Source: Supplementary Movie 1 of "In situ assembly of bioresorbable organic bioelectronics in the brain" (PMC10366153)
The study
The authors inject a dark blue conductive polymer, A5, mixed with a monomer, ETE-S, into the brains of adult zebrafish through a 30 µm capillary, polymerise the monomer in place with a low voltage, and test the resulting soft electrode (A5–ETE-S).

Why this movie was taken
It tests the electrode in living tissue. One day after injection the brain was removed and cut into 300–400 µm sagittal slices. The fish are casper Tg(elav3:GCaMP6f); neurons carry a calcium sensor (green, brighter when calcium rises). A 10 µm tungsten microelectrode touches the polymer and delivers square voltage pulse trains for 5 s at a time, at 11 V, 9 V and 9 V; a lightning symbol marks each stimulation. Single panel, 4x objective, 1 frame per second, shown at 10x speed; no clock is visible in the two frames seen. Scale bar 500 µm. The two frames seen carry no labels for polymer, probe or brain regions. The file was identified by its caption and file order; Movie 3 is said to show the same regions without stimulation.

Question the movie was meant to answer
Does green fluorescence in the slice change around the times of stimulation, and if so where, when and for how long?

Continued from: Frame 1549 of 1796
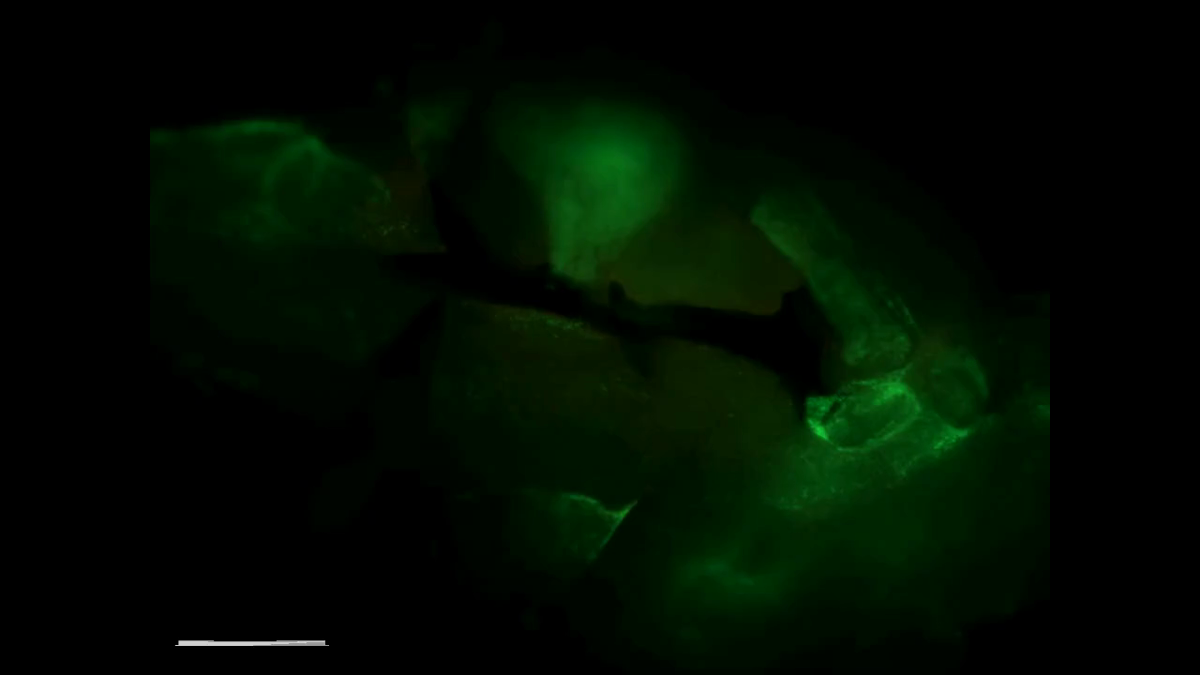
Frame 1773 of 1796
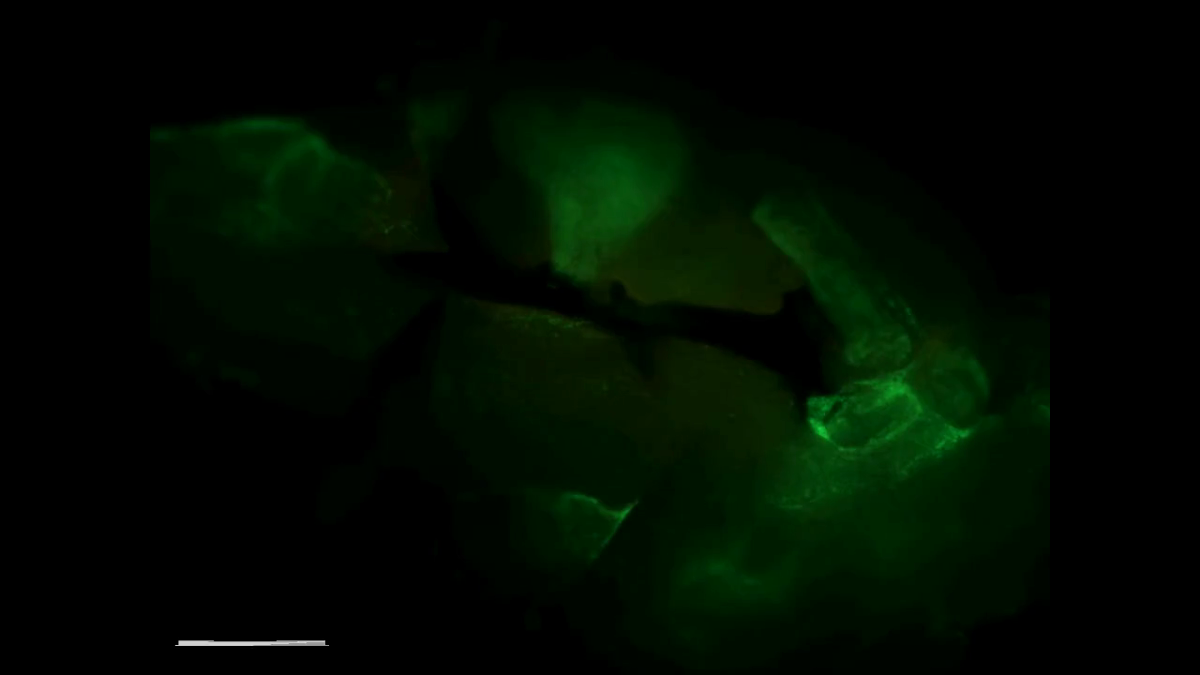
The fan-shaped territory's neurons finish exporting most of the calcium from the third wave, and the slice returns to quiet. The last bright patch, in the far upper body, fades over roughly the first third of the interval, then the glow changes only slowly. No front enters the lower body or stem, so the wave did fail there rather than arrive late. The lower body, though, still glows about half again as brightly as before the second train, and keeps edging down. The band, small round lobe and intervening tissue stay quiet, with no stimulation symbol present.

Three recoveries suggest that the band's pumps and exchangers can still restore resting calcium. The lower fan is the exception: after its one large wave it has not regained its earlier level for minutes, so some lasting calcium load there is likely. Each large response began within about a second of a symbol and none in the long gaps, where only small local flickers occurred, which makes the pulses the likely trigger. The persistence and variable extent point to local self-sustaining activity. Calcium alone cannot separate spreading depolarisation from prolonged synaptic firing, and with the electrode's position unresolved, neither can I say whether current or fibres reached the two sites.

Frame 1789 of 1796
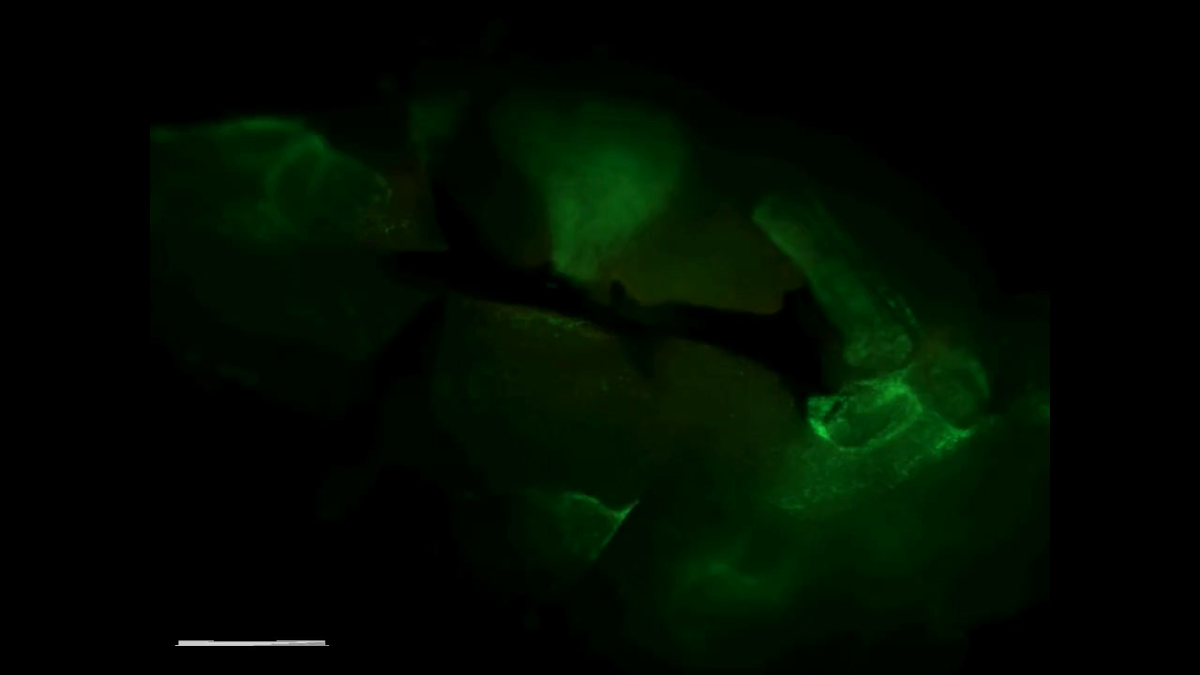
The slice's neurons stay quiet as the movie nears its end: the fan-shaped territory, long band, small round lobe and tissue between the territories show no wave or rebound after the third response, and no stimulation symbol is present. The band is back at its resting GCaMP level. The lower fan is steady over this short interval but remains well above where it stood before the second train, so its cells are stable rather than fully recovered. Whether either territory could respond again is untested.

Across the three trains, the band filled almost fully each time, while the fan's response ranged from its corner alone to its whole body and stem. Fixed inputs or low thresholds probably set where activity starts: the corner each time, and the middle of the band in the second and third trains, where a small flicker also arose without pulses. The tissue's recent history may set how far it spreads, although the first train's voltage also differed. Separating spreading depolarisation from prolonged synaptic firing would need recordings of extracellular potassium or field potential, or blockers of glutamate receptors.

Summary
Neurons in this slice rest at low calcium, load with calcium when depolarised, and clear it with pumps and exchangers. Two territories, an elongated band (possibly granule cells of the corpus cerebelli) and a fan-shaped region (possibly the valvula), make large responses only around the three stimulation symbols, which first appear near frames 361, 946 and 1441.

- First train: the band fills to its tip by about frame 373 and clears by about 457, while only the fan's corner responds strongly. A small round lobe, a patch beside the fan and a diffuse area below the dark cleft also brighten, the last for minutes.
- Second train: the band fills again. The fan recruits from its corner through its body (973) to the bottom of its stem (by 1009). Its upper part recovers by about 1261; its lower body never quite does.
- Third train: the band fills again. The fan's wave crosses its upper body slowly (1497), fails before the lower body and stem, and has faded by 1773.

If three file frames make one second, the band's front toward its tip moves at about 7 mm/min each time. The fan is crossed at roughly 14 mm/min in the second train but just over 2 mm/min in the third. Cortical spreading depolarisation travels at 2–9 mm/min (PMC5602748), and seizure-like fronts in slices at up to about 1 mm/s (PMC8797236), so both spreading depolarisation and network discharge are plausible.

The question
Yes: neuronal GCaMP fluorescence rises around all three stimulations, in the band and the fan (frames 369, 953 and 1449). The rise begins in the same image as the symbol or about one image before it, so symbol and pulse may be misaligned by about a second. The symbol is shown for about 8–9 seconds on this timing, longer than the stated 5-second train.

Each band stretch stays above half its peak for about 11–19 seconds. The fan's corner lasts about 9 seconds after the first train and 15 or more after the others; after the second, the lower body lasts about 40 seconds, with a residue for minutes. In the gaps there are only small local flickers, in the fan's upper body near frame 625 and the band's middle near frame 1330.

The timing makes the pulses the likely trigger, but these regions can also fire alone: in the paper's unstimulated movie of the same regions (Movie 3), the fan flares once, the band once, and the band's tip flickers every 8–18 seconds for a time. The movie does not show that the polymer delivered the pulses: its position is unresolved, and a probe-without-polymer control is needed.

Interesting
1. The fan's smallest response followed the reported 11 V train and its largest the first 9 V train. Earlier activity may have primed its neurons, or electrode contact may have changed. The difference is clear, its cause a guess. Randomised voltages with measured current and varied intervals would test this.

2. The third wave stopped before the lower fan, whose glow was still about 1.6 times its earlier level when that train began and stayed high to the end, while the forebrain end of the slice slowly dimmed. Overall brightening cannot explain it, so incomplete calcium recovery may have left these cells refractory. Confidence is moderate for the raised signal, low for its effect. Ratiometric calcium imaging and longer rests would test it.

3. The spot in the band's middle that flickered alone near frame 1330 lies where the second and third responses began. Pulses may tip an already unstable group of neurons into a wave, rather than exciting the tissue evenly. The band also cleared first in its lower middle and stayed active longest toward its tip in those trains. Confidence is moderate for the site, low for the cause. Subthreshold pulses, and potassium and field recordings at this spot, would test it.

